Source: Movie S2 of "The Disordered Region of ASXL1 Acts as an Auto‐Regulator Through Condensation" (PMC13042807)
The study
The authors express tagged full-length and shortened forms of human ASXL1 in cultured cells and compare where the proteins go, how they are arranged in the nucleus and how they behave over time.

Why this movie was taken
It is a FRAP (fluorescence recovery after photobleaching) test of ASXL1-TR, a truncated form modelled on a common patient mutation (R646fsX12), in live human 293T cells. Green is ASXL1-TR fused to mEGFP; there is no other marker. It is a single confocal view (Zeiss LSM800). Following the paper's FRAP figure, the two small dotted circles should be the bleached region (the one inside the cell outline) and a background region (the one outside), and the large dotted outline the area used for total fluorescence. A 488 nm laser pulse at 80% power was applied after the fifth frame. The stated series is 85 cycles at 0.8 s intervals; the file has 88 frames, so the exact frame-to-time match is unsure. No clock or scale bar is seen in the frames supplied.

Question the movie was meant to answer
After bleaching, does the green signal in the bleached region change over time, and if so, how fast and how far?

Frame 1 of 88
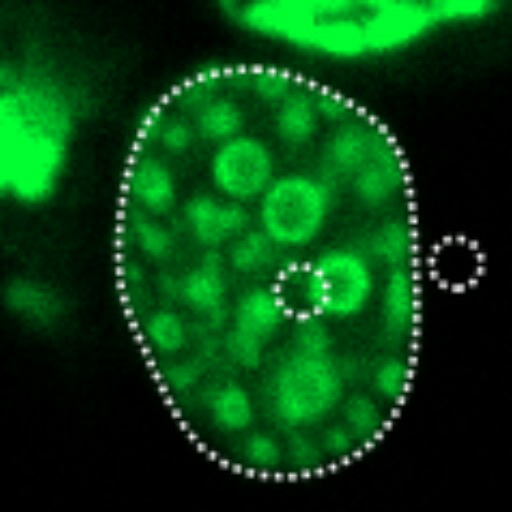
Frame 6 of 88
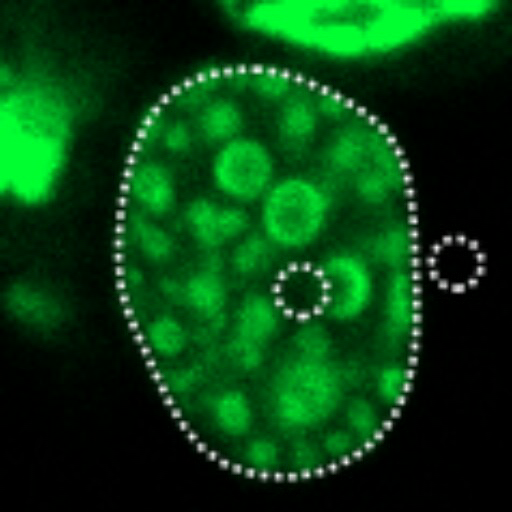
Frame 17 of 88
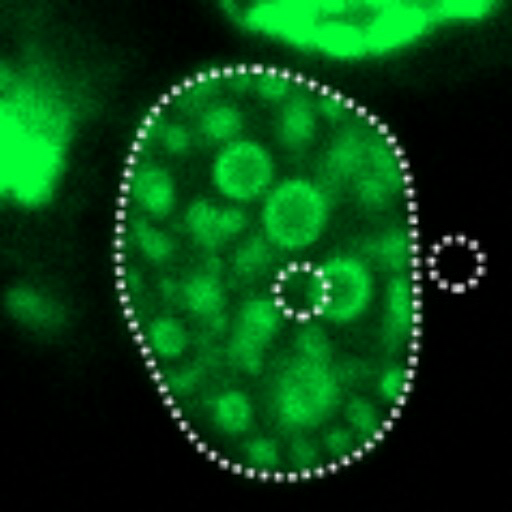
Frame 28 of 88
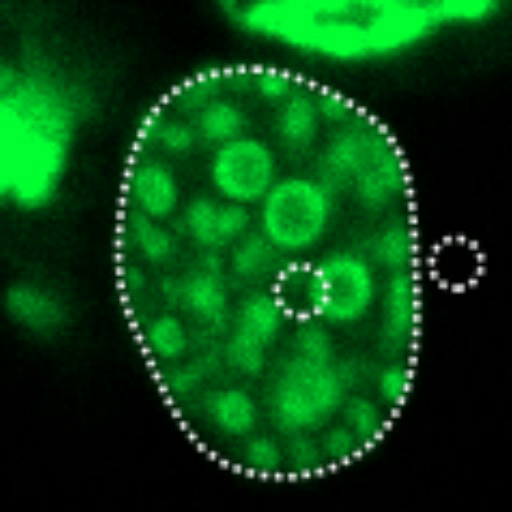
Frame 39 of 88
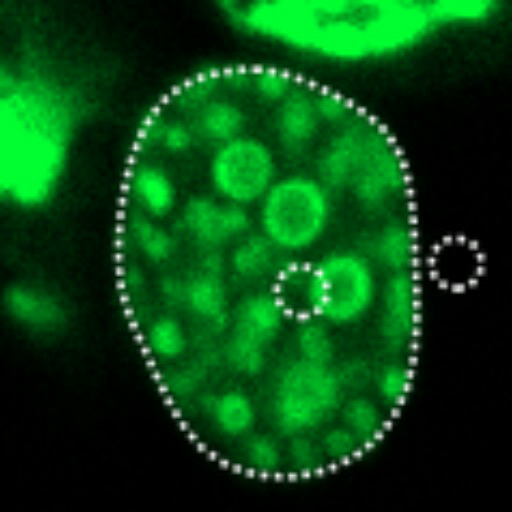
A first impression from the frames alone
ASXL1-TR mixes inside the body before the body refills from outside. Seen: over frames 6-10 the bleached edge gains while the surviving crescent loses about a tenth of its signal and the body's total stays nearly level. The total rises from about frame 12, and the two sides regain their original ratio by about frames 31-39 while the whole body is still filling. A more distant rimmed body does not dim in the early interval. Inference: molecules redistribute within the body faster than they cross its boundary, so the boundary may slow entry. In other work preferential internal mixing separates liquid-like condensates from clustered binding sites (PMC9758202), but less than half of this body was bleached and it is one cell, so this is a hint. The authors' single spot curve would blend these two processes.

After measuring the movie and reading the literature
Bleached ASXL1 body evens out before refilling
In the one nuclear body bleached in this movie, the bleached edge of mutant ASXL1 brightened while the intact side dimmed slightly, before the body as a whole refilled; ordinary spreading through the nucleus can account for most of this, so a special boundary is not shown.

This rests on one bleached body in one cell; the experiments that would decide the mechanism are not available. Seen: redistribution precedes refilling. Untested: its cause.

When part of a protein-rich body is bleached, unbleached molecules may come from the rest of the body or from outside. If the boundary holds molecules back, the intact side should dim noticeably before the body refills. The first reader saw that sequence in a rimmed ASXL1-TR body.

The sequence is in the pixels. The far rim keeps its brightness in frame 6 (peak 231) and falls to 201 by frames 9-10, so the loss follows the pulse. Relative to distant nucleus, the bleached edge climbs from 0.52 to 0.72 by frame 12, the crescent drops from 0.95 to 0.88, and the total stays at 0.80-0.82. The edge half-recovers in about 8 frames, the total in about 17. Two details need correcting. The nucleus brightens by about 11%, so most of the later filling is apparent. And while one distant body stays level, two nearer unbleached ones dim by 5-8%.

Does this show a boundary? No. Simulated spreading over the pre-bleach pattern, with no barrier, gives a crescent dip to 0.88, a flat early total and late refilling. The adapted normalised dip, 0.08-0.10, lies at the published free-diffusion level of 10 +/- 3%.

Evidence against my reading is real. The measured dip is deeper than the no-barrier model's, and a boundary factor of 0.1-0.2 fits better in six of six variants of this body and none of four displaced pseudo-bodies. But brightness wander of unbleached patches gives as strong a preference in 3 of 14 trials, and the gain shrinks when only body traces are fitted. A sealed body is excluded. Exchange with a well-mixed outside pool fails when the pool is measured or constant, yet fits best when the pool is free. Clustered binding therefore remains possible.

The paper shows this nucleus in Figure 1F and plots an averaged spot curve; I found no two-sided analysis in the text, the FRAP panels of Figures 1, 2, 3 and 6, or supplementary legends. Supplementary FRAP images could not be displayed. The spot covers mostly dim nucleoplasm and the body's edge, so this cell's curve mixes compartments. The nearest work shows internal mixing in nucleoli but only a subtle dip for HP1 in chromocentres; a calibrated test exists. What is new is one incidental ASXL1-TR time course. Movie S1 has no bleach, so repetition is untestable here. Half-bleaching many bodies would decide.

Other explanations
1. Partial boundary barrier, preferential internal mixing (about 20%). For: SSE 0.080 without barrier, 0.054 at factor 0.1; preferred in 6 of 6 analysis variants of the one body, in 0 of 4 displaced pseudo-bodies. Against: adding the brightness wander of unbleached patches to no-barrier data gave an equal or larger false preference in 3 of 14; correcting the data by each patch left a barrier preferred in 10 of 14. With body traces alone the gain shrinks to 0.050 versus 0.041. A sealed body is rejected (SSE 0.38). Image blur in the dark gap can mimic a low factor.
2. Clustered binding with a well-mixed outside pool (about 15%). Fitted in a check. Against: with the measured pool it fits poorly (SSE 0.164 for 30-60 px outside, 0.263 for the ring round the body), and with a constant pool 0.073, versus 0.050 for diffusion. For: with a freely fitted recovering pool (4 parameters, starting about 0.83) it fits best, 0.038. That pool starts below the ring's 0.90, though the nearest outside zone was 0.81. So it is not excluded.
3. Focus/position change or brightness drift as main cause (about 10%). For: 1-3 px shift early, 5-8% dimming of some unbleached bodies, 11% nuclear rise. Against: edge and crescent move in opposite directions, registered and unregistered agree. It probably adds to the dip.
4. Overlay or saturation: excluded as the cause.

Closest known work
Nearest: PMC7163299 (opened): half-bleaching shows preferential internal mixing for NCL and NPM in nucleoli, but only a subtle dip for HP1 and MECP2 in chromocentres; with no boundary a subtle transient dip is expected, as seen here.
PMC9758202 (opened): calibrated half-bleaching; dip above 10% signals a barrier, free diffusion 10 +/- 3%. Same readout; here a different protein, an incidental partial bleach and n=1.
PMC11424094 (opened): theory of interface-limited exchange; no ASXL1.
PMC8983581 (opened): FRAP of mEGFP-NUP98-HOXA9 puncta; no two-sided half-bleach passage found.
PMC8580480 (abstract only): spatial FRAP theory.
Left as new: only the two-sided time course for one ASXL1-TR body; no such ASXL1 measurement was found in checks.

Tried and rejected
- First dot mask and threshold tracking failed; replaced.
- First barrier optimiser did not move P from its start; replaced by a P profile.
- Robustness: a barrier is mildly preferred in 6 of 6 variants, but body radius 26 px changes the fit strongly.
- Pseudo-bodies: dips -0.03 to 0.04 registered but up to 0.09 unregistered, so the unregistered 0.10 is not distinctive. They cover mixed material and are imperfect controls.
- Patch-wander null: 3 of 14 match or exceed the real preference, so no barrier claim.
- My earlier inference that a well-mixed pool is unlikely was tested: it fails with measured or constant pools but fits with a free pool, so its probability was raised.
- Supplementary FRAP images could not be shown.

